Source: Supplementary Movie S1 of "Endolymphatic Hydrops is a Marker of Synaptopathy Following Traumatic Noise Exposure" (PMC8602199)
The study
The authors expose awake 4- to 6-week-old CBA/CaJ mice to 2 h of 8-16 kHz noise at different intensities, then measure endolymph volume in the living cochlea and, in other mice, count hair cell synapses a week later.

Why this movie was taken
It follows one anaesthetised mouse after 95 dB SPL noise, one of several levels tested (control, 80, 90, 95, 100 dB). It is a time-lapse of label-free optical coherence tomography cross-sections (greyscale, single panel) through the apical turn of the left cochlea, near the 9 kHz location, imaged through the opened middle ear bulla with the otic capsule intact. The paper says Reissner's membrane, the basilar membrane and the tectorial membrane can be resolved in such images. The green clock gives time since noise ended, from 3 h 1 min to 6 h 56 min. No scale bar.

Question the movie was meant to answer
Does the position of Reissner's membrane change over the hours after this noise exposure, or does it stay the same?

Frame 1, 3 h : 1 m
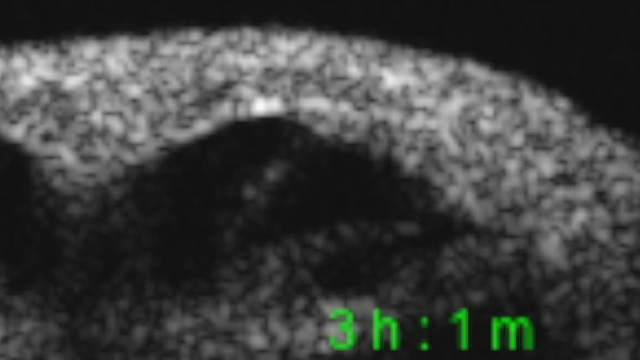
The cochlea's apical turn keeps two fluids apart here, and Reissner's membrane, a two-cell-thick sheet, is the compliant wall between them. Beneath the strongly scattering otic capsule it appears as a faint oblique line running from the lateral wall down toward the spiral limbus. Perilymph-filled scala vestibuli lies on its modiolar side. Endolymph-filled scala media lies on the other, closed off by the lateral wall. Along its floor a thin band reaches out from the limbus, most likely the tectorial membrane, over a dark pocket, most likely the inner sulcus; the tissue lateral and deep to the pocket is probably the organ of Corti. From other work, the stria vascularis in the lateral wall secretes K⁺ and maintains a potential of about +80 to +100 mV, driving current through hair cells. Strong noise can disturb this balance: K⁺ building up in endolymph would draw in water and bow the membrane into scala vestibuli (hydrops). The experiment asks whether 95 dB does this.

At 3 h after noise, scala media is open and its boundary membrane, though broken into patches, follows a nearly straight course. In the study's other recording, whose noise level is not printed, the membrane is already visibly arched at this time; nothing like that is seen here. A slight bow cannot be excluded, because the line is weak and there is no pre-noise image. Hair cells and synapses are not resolved, so the membrane's position is the readout to follow.

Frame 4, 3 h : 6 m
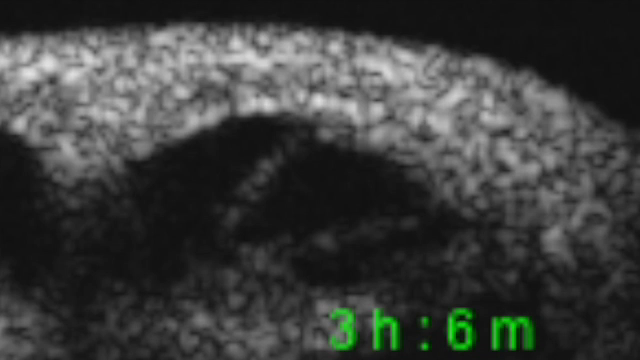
Endolymph volume seems to hold steady over these five minutes. Reissner's membrane is easier to trace now, as an almost straight sheet from its attachment near the roof of the turn to the spiral limbus, without the outward curve into scala vestibuli that marked hydrops would give. This strengthens the earlier impression of a nearly straight membrane, although a slight bow still cannot be excluded. Its clearer line is more likely a change in speckle than a thicker or tauter membrane.

The bone contour and the presumed tectorial membrane with the pocket beneath it have also shifted slightly, and the bone's fine pattern has partly changed. This suggests the preparation or imaging plane moved rather than fluid pushing on one membrane.

With so compliant a boundary, a steady shape probably means that ion and water entry into endolymph roughly matches removal. Five minutes is too short to reveal slow swelling or recovery, and the image cannot report K⁺ concentration or hair-cell function.

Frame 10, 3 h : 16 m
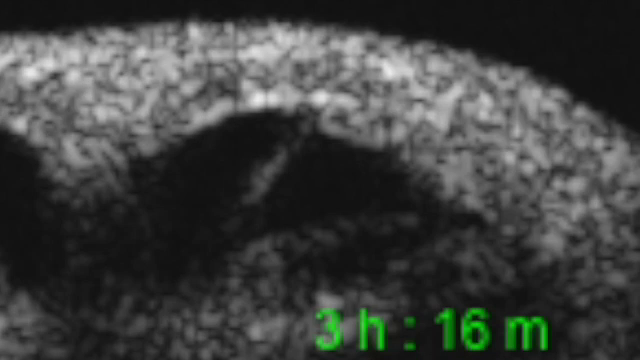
Scala media shows no sign of filling in these ten minutes. Other work puts the half-time of water turnover across this epithelium at only about 8 minutes (PMC4081528), so a strong osmotic pull should already be starting to show. Reissner's membrane still runs almost straight from the roof of the turn toward the limbus and has not bowed into scala vestibuli. It sits slightly farther toward scala media, the opposite of what swelling would do, and the bone beside its roof attachment has shifted a little the same way. The bone keeps its fine scattering pattern, so the plane is nearly the same. A small movement of the preparation, plus the membrane's own uneven signal, is more likely than endolymph loss.

The membrane's lower end near the limbus has faded, and the pocket beneath the presumed tectorial membrane is less distinct. With no change in the membrane's course, weaker scattering is a likelier cause than a tear or collapse. A rupture mixing the fluids cannot be excluded by structure alone, but nothing here requires one. The results still fit balanced ion and water transport, or a slower change not yet visible.

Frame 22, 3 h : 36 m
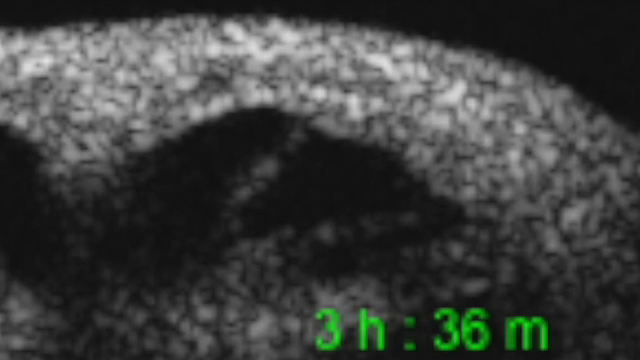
Endolymph volume shows no sustained rise or fall over these 20 minutes. Reissner's membrane now lies slightly farther toward scala vestibuli, the direction swelling would push it, but it moved back and forth within the interval by only a few per cent of its span. The bone keeps its fine pattern throughout and shifts slightly the same way, so a small movement of the preparation and the uneven signal of a weakly scattering sheet explain this better than filling and draining.

The membrane's lower part is traceable again almost to the spiral limbus, which weakens the case for a tear at the earlier fade. Its course here qualifies the "nearly straight" description: just above the limbus it may turn back slightly, leaving a shallow bow into scala vestibuli. Without a pre-noise image, that could be normal anatomy or mild, already established swelling.

The presumed tectorial membrane again stands apart from the dark pocket beneath it, with no visible collapse onto the organ of Corti. Salt and water entry probably still balances removal, although changes smaller than this positional scatter would be missed.

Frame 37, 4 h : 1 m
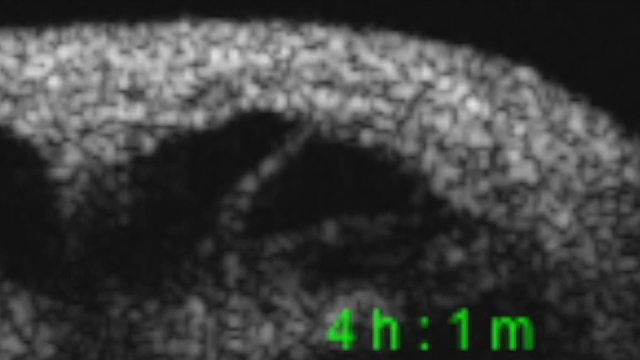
Endolymph volume still shows no net change, now one hour into the recording. Reissner's membrane is traceable from its roof attachment almost to the spiral limbus, and its lower part turns down more steeply, making a shallow bow into scala vestibuli. The curve was already apparent by 3 h 41 min and looked flatter at 3 h 46 min, with no steady increase, so it is better read as the sheet's slight existing curvature, seen with varying clarity, than as new filling.

The bone's fine pattern changed at 3 h 51 min, so a small shift in imaging plane also contributes. The presumed tectorial membrane stands out a little more and still bounds an open scala media.

If K⁺ were still accumulating and drawing in water, the bow should deepen over an hour. In other work, water in endolymph turns over with a half-time of about 8 minutes and K⁺ about 55 minutes (PMC4081528), so an hour is long enough for water to follow a growing ion load. The absence of deepening suggests that any osmotic load has already equilibrated or was small. Whether this bow is normal or mild hydrops cannot be decided without a baseline.

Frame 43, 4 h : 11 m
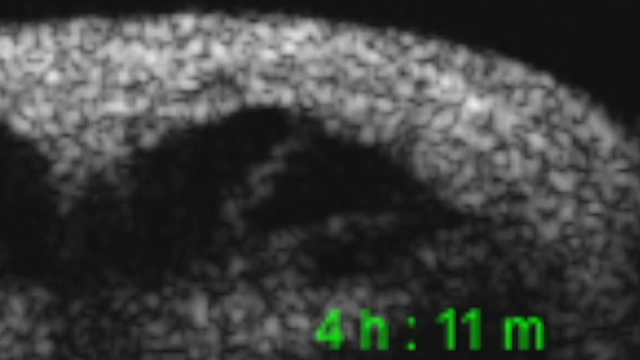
Endolymph volume shows no measurable change over these ten minutes. Reissner's membrane still spans from near the roof of the turn toward the spiral limbus along much the same course, and scala media stays open above the presumed tectorial membrane. The shallow bow seen at 4 h 1 min has not deepened. It is harder to judge now because the membrane looks fainter and ragged, which supports treating it as an existing shape rather than continuing filling.

The ragged line could suggest a slack membrane, as might follow loss of endolymph, but scala media has not narrowed to match. The membrane was smoother five minutes earlier, so speckle is the likelier cause. The faint stretch near its roof attachment is likewise weak evidence for a tear. The bone has also shifted slightly and part of its fine pattern has changed, so small membrane displacements cannot be read as fluid movement.

Salt and water entry therefore probably still balances removal more than four hours after the noise, though this does not show that hair cells or their synapses escaped injury.

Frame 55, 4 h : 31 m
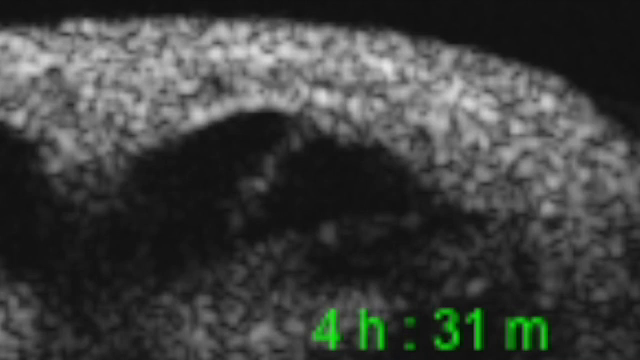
Endolymph volume again shows no net change over these 20 minutes, so any osmotic load left by the noise is not measurably driving more water into scala media. Reissner's membrane keeps much the same course from the roof of the turn toward the spiral limbus. By 4 h 16 min it was a smooth, continuous sheet that bent downward near its lower end. That argues against the slackness or tear considered at 4 h 11 min, and fits a shallow standing bow into scala vestibuli. The bow has not clearly deepened since, though the membrane's lower end has faded again.

The lateral corner of scala media looks blunter and the presumed tectorial membrane less distinct from the pocket beneath it. The bone keeps its fine pattern across these images, so the plane is much the same. Weak signal from these dim structures is likelier than lateral-wall swelling or collapse of the sensory tissue.

Ninety minutes of stability fits balanced ion and water transport, but mild hydrops already established before recording would look the same.

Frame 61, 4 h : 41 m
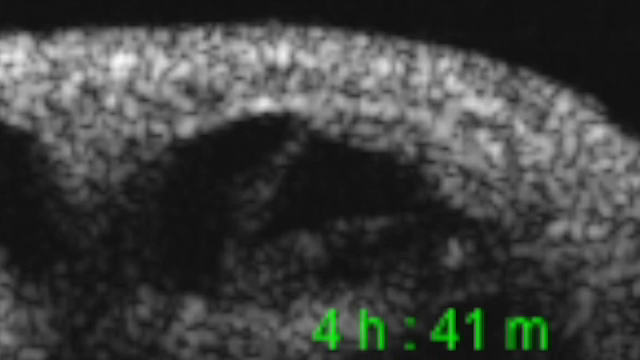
Endolymph volume again shows no convincing change. At 4 h 36 min Reissner's membrane was a continuous sheet curving smoothly down to the spiral limbus, a shallow bow into scala vestibuli. Five minutes later its upper part runs straighter, and the lower part spreads into a diffuse band.

Fluid leaving scala media could flatten the bow, but the space has not narrowed. Its lateral corner reaches at least as far as before, and the presumed tectorial membrane still bounds it as a thin, sloping line. In the same step the otic capsule contour shifted laterally, its fine pattern was replaced, and the limbus and adjoining wall of scala vestibuli changed outline. Neighbouring steps show no such replacement, so this is a genuine change of slice through the turn, and it explains the flattening better than drainage. The diffuse lower band probably reflects an oblique cut or speckle, not thickening.

The bow therefore depends partly on the plane imaged, which makes it weaker evidence for mild hydrops. Stable salt and water balance remains the simplest reading.

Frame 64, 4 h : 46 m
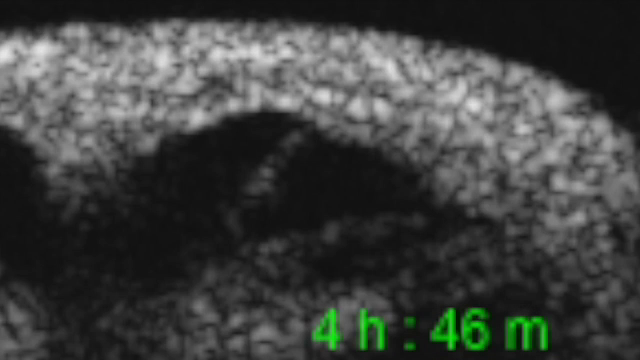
Endolymph volume again shows no net change. The otic capsule and the presumed tectorial membrane have regained the fine pattern they had at 4 h 36 min, so the section is back in nearly the slice it left five minutes ago. With it, Reissner's membrane regains its former look: it leaves the roof of the turn at almost the same place, and its lower part has sharpened from a diffuse band into a narrower, beaded line that steepens toward the limbus, with a shallow bow into scala vestibuli. The flattening and apparent thickening at 4 h 41 min therefore belonged to the other slice, not to drainage and refilling.

The tectorial membrane is a clearer sloping band above the inner-sulcus pocket, without visible collapse. Scala vestibuli looks roomier only because the bony partition from the neighbouring turn has receded, again as it was before, and not because perilymph moved.

The membrane's return to the same place in the same slice is good evidence that endolymph volume did not change over these ten minutes. Mild hydrops established before recording remains possible.

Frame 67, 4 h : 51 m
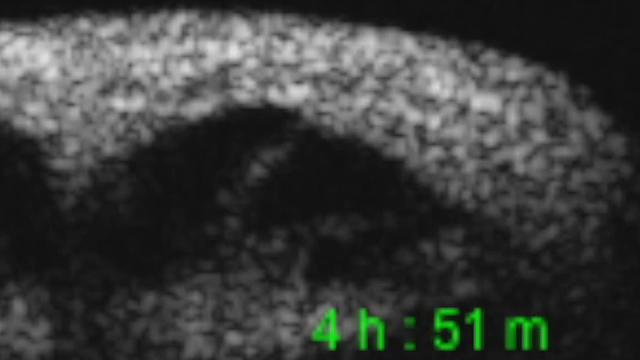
Endolymph may look slightly fuller, but this is not convincing swelling. Reissner's membrane now lies farther toward scala vestibuli and arches more before turning toward the spiral limbus, the direction in which added endolymph would push it. However, the inner edge of the bone beside scala media and the outer capsule contour have moved the same way by a similar amount, and the bone's fine pattern has been largely replaced. A shift in imaging plane therefore probably explains most of the displacement.

The membrane's lower end has dissolved into scattered speckle near the limbus, so the depth of the arch is poorly constrained. The presumed tectorial membrane has broken into patches rather than a continuous band, yet the pocket beneath it remains open, which favours weak scattering over collapse.

A real osmotic influx of water should keep the membrane displaced relative to its attachments in later frames. Until that appears, balanced salt and water transport, or hydrops established before recording, remains the simpler reading.

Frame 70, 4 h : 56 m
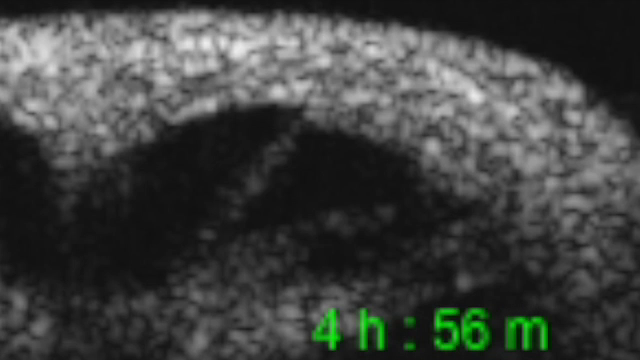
Endolymph volume shows no lasting rise, so the extra arch at 4 h 51 min fails the test set for real swelling. Reissner's membrane now runs almost straight from its roof attachment, as a beaded but traceable line nearly to the spiral limbus, and no longer arches into scala vestibuli. Rapid loss of endolymph could flatten it, but scala media has not clearly narrowed and its lateral corner still reaches deep under the bone. The otic capsule has shifted laterally and part of its fine pattern has changed, so a small change of slice is the likelier cause.

The presumed tectorial membrane is again a sloping band over the inner-sulcus pocket, so the patchiness five minutes ago was probably weak scattering rather than damage.

The membrane looks straight here even with its lower part visible, so the shallow bow seen at other times is not a constant feature of every section. Evidence for standing hydrops is therefore weaker, and balanced salt and water transport remains the simplest reading.

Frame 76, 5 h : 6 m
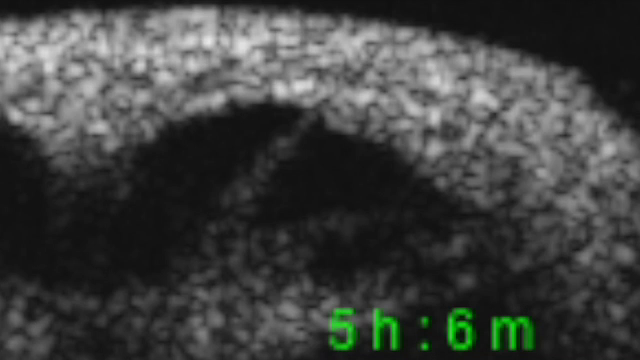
Endolymph volume shows no net change two hours into the recording. Reissner's membrane looked slightly bowed into scala vestibuli at 5 h 1 min, where its lower part steepened, but by 5 h 6 min its upper and middle parts run nearly straight again. Such a brief reversal is no larger than the earlier scatter, so it is not evidence of filling and draining.

The membrane now lies slightly farther toward scala media, but its roof attachment has moved the same way, and scala media still reaches deep beneath the lateral bone, which argues against substantial endolymph loss. The bone keeps its fine pattern across these images, so the plane is nearly unchanged. The likelier source of the flicker is the membrane itself, which scatters weakly and unevenly, or a very small movement of this slack sheet.

The membrane's lower end merges into haze near the limbus, and the presumed tectorial membrane is fainter. Weak scattering at depth is likelier than injury, because the pocket beneath it remains partly visible. Salt and water entry probably still matches removal, though mild swelling established before recording cannot be excluded.

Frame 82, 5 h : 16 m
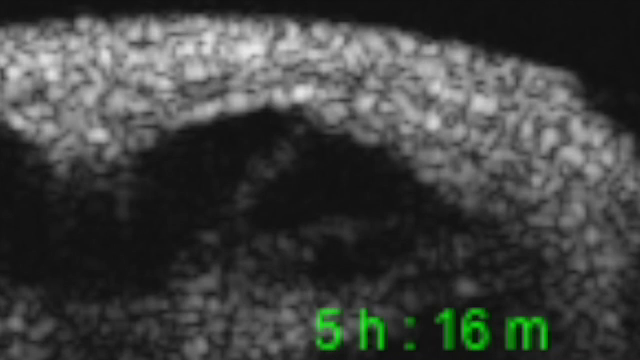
Endolymph volume still shows no net change more than five hours after the noise. At 5 h 11 min Reissner's membrane was a beaded, almost straight sheet. By 5 h 16 min it is fainter, and its lower part drops more steeply, giving a slight bow into scala vestibuli. Filling could deepen that curve, but the lower membrane lies, if anything, closer to scala media, which has not visibly widened. The whole capsule has moved slightly deeper while keeping most of its fine pattern, so the preparation shifted a little in nearly the same slice. The membrane's weak signal then accounts for much of its apparent change in shape.

The membrane now fades before reaching the limbus. A tear there cannot be excluded, but weak scattering is likelier because the membrane above it has not collapsed. The presumed tectorial membrane stands out better above the inner-sulcus pocket, supporting the view that its faintness at 5 h 6 min was not injury. Balanced salt and water transport remains the simplest reading, with earlier mild hydrops still possible.

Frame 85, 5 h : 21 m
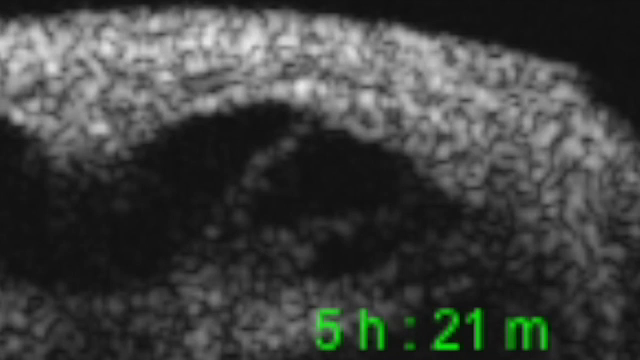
Endolymph volume again shows no net change over these five minutes. Reissner's membrane keeps almost the same path from the roof of the turn but is now a sharper, beaded line that steepens midway, so the slight bow into scala vestibuli persists without clear deepening. Isolated scatterers continue its course toward the spiral limbus, which weakens the case for the tear left open at 5 h 16 min, although the lowest stretch is still not a continuous sheet.

The otic capsule's outer surface and inner edge both moved slightly outward while its fine pattern was kept, so the preparation shifted a little in nearly the same slice. The new beads along the membrane therefore arise in the membrane itself. In other live tissue, motion inside cells makes such speckle vary (PMC8363479), and this cellular sheet may do the same, or it may stir slightly in the fluid.

Scala media still reaches its lateral corner with no clear widening. The presumed tectorial membrane looks patchier, but the pocket beneath it remains open, which favours weak scattering over collapse. Salt and water entry probably still matches removal. A bow that returns at similar depth could be normal anatomy or mild hydrops established before recording.

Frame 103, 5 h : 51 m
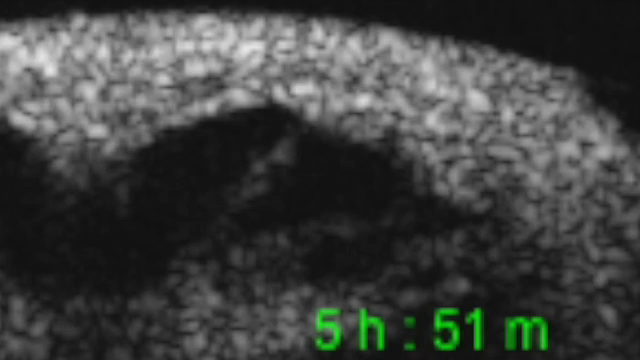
Endolymph volume shows no net change over this half hour, approaching six hours after the noise. Reissner's membrane steepened midway and bowed slightly toward scala vestibuli until about 5 h 31 min, broke into two offset patches at 5 h 36 min, then ran nearly straight from 5 h 41 to 5 h 51 min. Slow relief of mild hydrops deserves consideration. But the membrane was equally straight at 3 h and again around 5 h 11 min, and scala media has not narrowed, its lateral corner still reaching deep beneath the bone. The bone keeps its fine pattern through this half hour, so the slice is nearly constant. The difference amounts to a few per cent of the membrane's span, no more than its usual image-to-image scatter.

At 5 h 41 and 5 h 46 min the membrane was traceable almost to the spiral limbus, which makes the tear left open at 5 h 16 min unlikely; its lower end has since faded again. The presumed tectorial membrane is dim but still bounds scala media, without visible collapse. Salt and water entry probably still matches removal, and standing hydrops has less support.

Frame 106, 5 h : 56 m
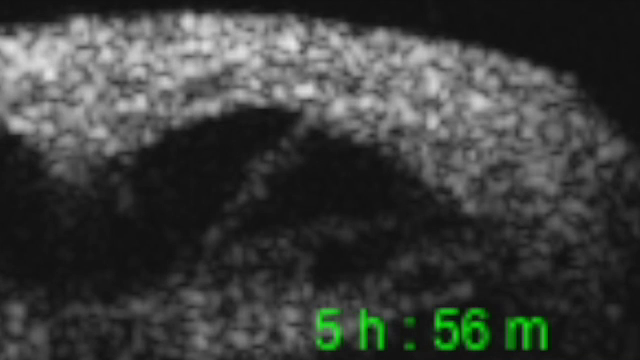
Endolymph volume shows no net change over these five minutes, nearly six hours after the noise. Reissner's membrane is now a continuous, beaded sheet from the roof of the turn almost to the spiral limbus, so the fading of its lower end at 5 h 51 min was weak scattering, not loss of the barrier. Its course is nearly straight, with only a slight lean into scala vestibuli, and its middle has barely moved. The lateral bone's fine pattern has partly changed while that of the roof is mostly kept, so any change of slice is small.

Scala media stays open, as expected if salt and water entry still matches removal.

The presumed tectorial membrane is clearer, arching out from the limbus over the dark inner-sulcus pocket, with the presumed organ of Corti as tissue beyond. An acellular gel lying free over the sulcus would be expected to shift or sag if pressure in scala media changed much, and it keeps its place.

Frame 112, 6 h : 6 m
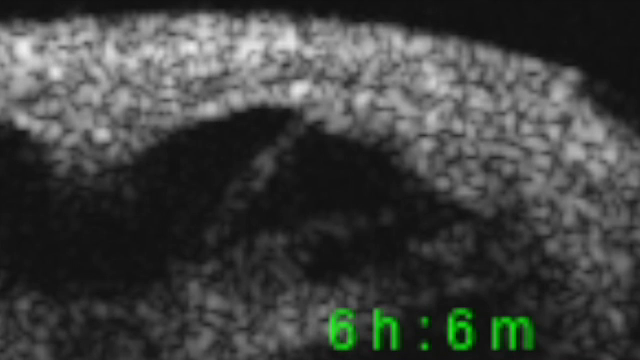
Endolymph volume shows no net change six hours after the noise. Reissner's membrane stayed a beaded, nearly straight sheet through 6 h 1 min and still leaves the roof of the turn at almost the same place. By 6 h 6 min its lower half leans farther into scala vestibuli and fades above the spiral limbus. Added endolymph would push it that way, but the lean rests on a faint, scattered stretch while the middle of the sheet does not bulge, so it is weak evidence for filling. In the same step the capsule's outer shoulder moved outward and the deep lateral bone brightened, although the roof kept its fine pattern, so a slight tilt of the section laterally may contribute. Salt and water entry probably still matches removal.

The dark pocket near the limbus persists beneath a fainter band, with a patch of tissue now distinct on its lateral side. The patch is probably organ of Corti, the pocket inner sulcus and the band tectorial membrane, though hair cells are not resolved.

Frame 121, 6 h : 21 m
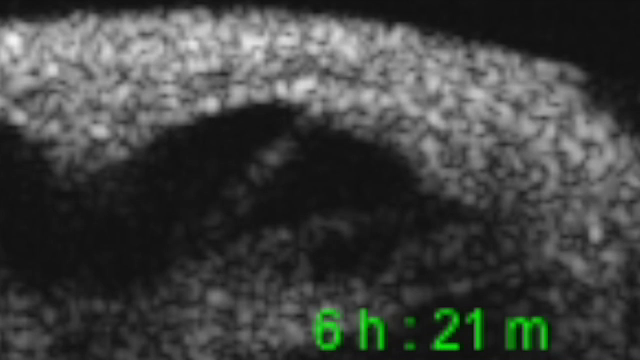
Endolymph volume shows no net change over these 15 minutes. At 6 h 11 min Reissner's membrane was a straight, beaded sheet running almost to the spiral limbus, so the slight extra lean into scala vestibuli at 6 h 6 min did not persist as accumulating endolymph would require. Its lower half steepened and faded at 6 h 16 min, and by 6 h 21 min only patches remain, still on nearly the same line. A tear is unlikely, because scala media stays open and the sheet was traceable ten minutes earlier. The bone and the presumed tectorial membrane kept their fine pattern through the last step, so the gaps come from the membrane's own weak, changing signal rather than a new slice.

A faint sloping line lies deep to the presumed organ of Corti, with a darker space beneath it, as it has at intervals through the recording. This is probably the basilar membrane over scala tympani, which supports reading the shallower pocket as inner sulcus. Salt and water entry probably still matches removal.

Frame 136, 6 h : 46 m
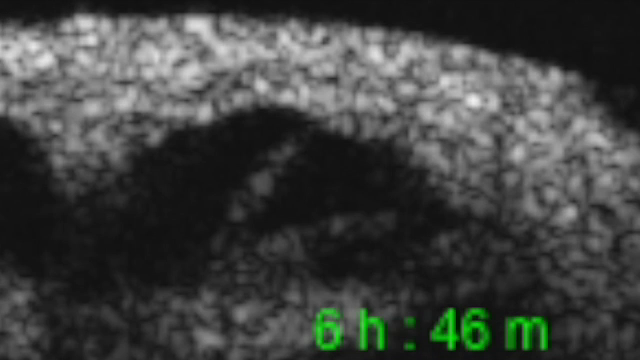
Endolymph volume shows no net change over these 25 minutes, so nearly seven hours after the noise nothing suggests delayed swelling or drainage. Reissner's membrane, only patches at 6 h 21 min, was a nearly straight line almost to the spiral limbus by 6 h 31 and 6 h 36 min. This supports reading the gaps as weak scattering, not a tear. It faded again at 6 h 41 min, then returned as a beaded sheet whose lower half steepens slightly. Scala media has not widened. In that last step the bone's fine pattern was largely replaced and the partition from the neighbouring turn grew, the largest change of slice since about 4 h 50 min, and this explains the steepening better than filling.

The new slice resembles the one imaged near 4 h 1 min, and the membrane crosses it in much the same place, so nearly three hours have added no visible endolymph. The presumed tectorial membrane again arches over its dark pocket, while the deep line of the presumed basilar membrane is hard to see here. Salt and water entry probably still matches removal; hair-cell and synapse injury remain untested here.

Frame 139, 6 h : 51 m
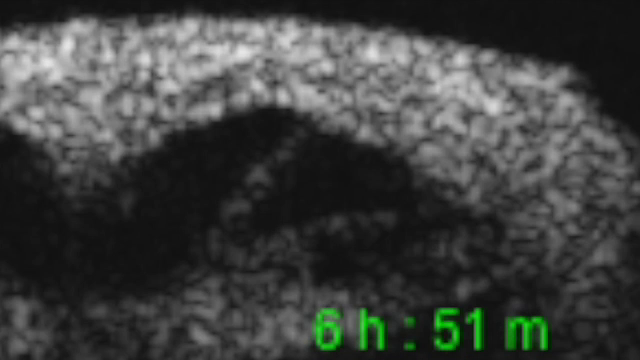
Endolymph volume shows no net change over these five minutes, almost four hours into the recording. Reissner's membrane leaves the roof of the turn at the same place and crosses the turn as a thinner, fainter beaded line. Its middle and lower parts lie slightly farther toward scala vestibuli before turning down at the spiral limbus. Added endolymph would push it that way, but the shift is within earlier scatter. The bone's fine pattern has partly changed while the presumed tectorial membrane keeps its own, so a small tilt of the slice or weaker scattering from the membrane is likelier. The steepening noted at 6 h 46 min has not grown into a bulge.

The presumed tectorial membrane keeps its position over the dark pocket, so the floor of scala media shows no sign of being displaced by pressure. Salt and water entry probably still matches removal, though a small, stable swelling present before 3 h would look the same.

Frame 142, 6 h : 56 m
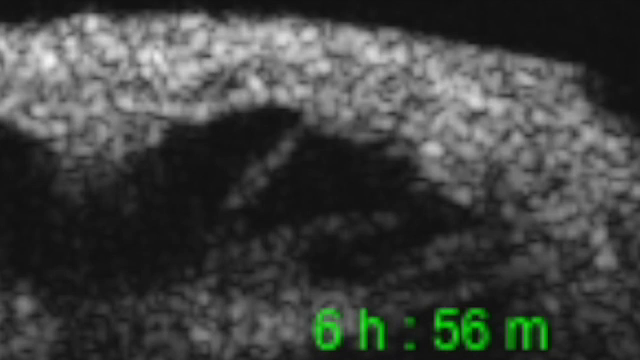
Endolymph volume ends the recording with no net change: almost seven hours after the noise, Reissner's membrane is again a nearly straight sheet, much as at 3 h. It is sharper than five minutes ago and no longer turns down at its lower end, which fades above the spiral limbus. Drainage could remove that slight lean, but scala media has not narrowed. The capsule's outer contour has shifted, yet the bone and the presumed tectorial membrane keep most of their fine pattern, so the slice is similar and the change in lean is of the size this faint sheet has shown throughout.

The presumed tectorial membrane has barely moved. The presumed organ of Corti now stands out as a sloping band beyond the dark pocket, with a line and darker space beneath it, as expected for the basilar membrane over scala tympani.

Over four hours the membrane varied without a sustained trend: averaged over 20 minutes, its position stays within a few per cent of its span. Water should turn over many times in that period, so salt and water entry probably matched removal. Swelling that resolved before 3 h, a small stable hydrops, or synapse injury would all escape this recording.

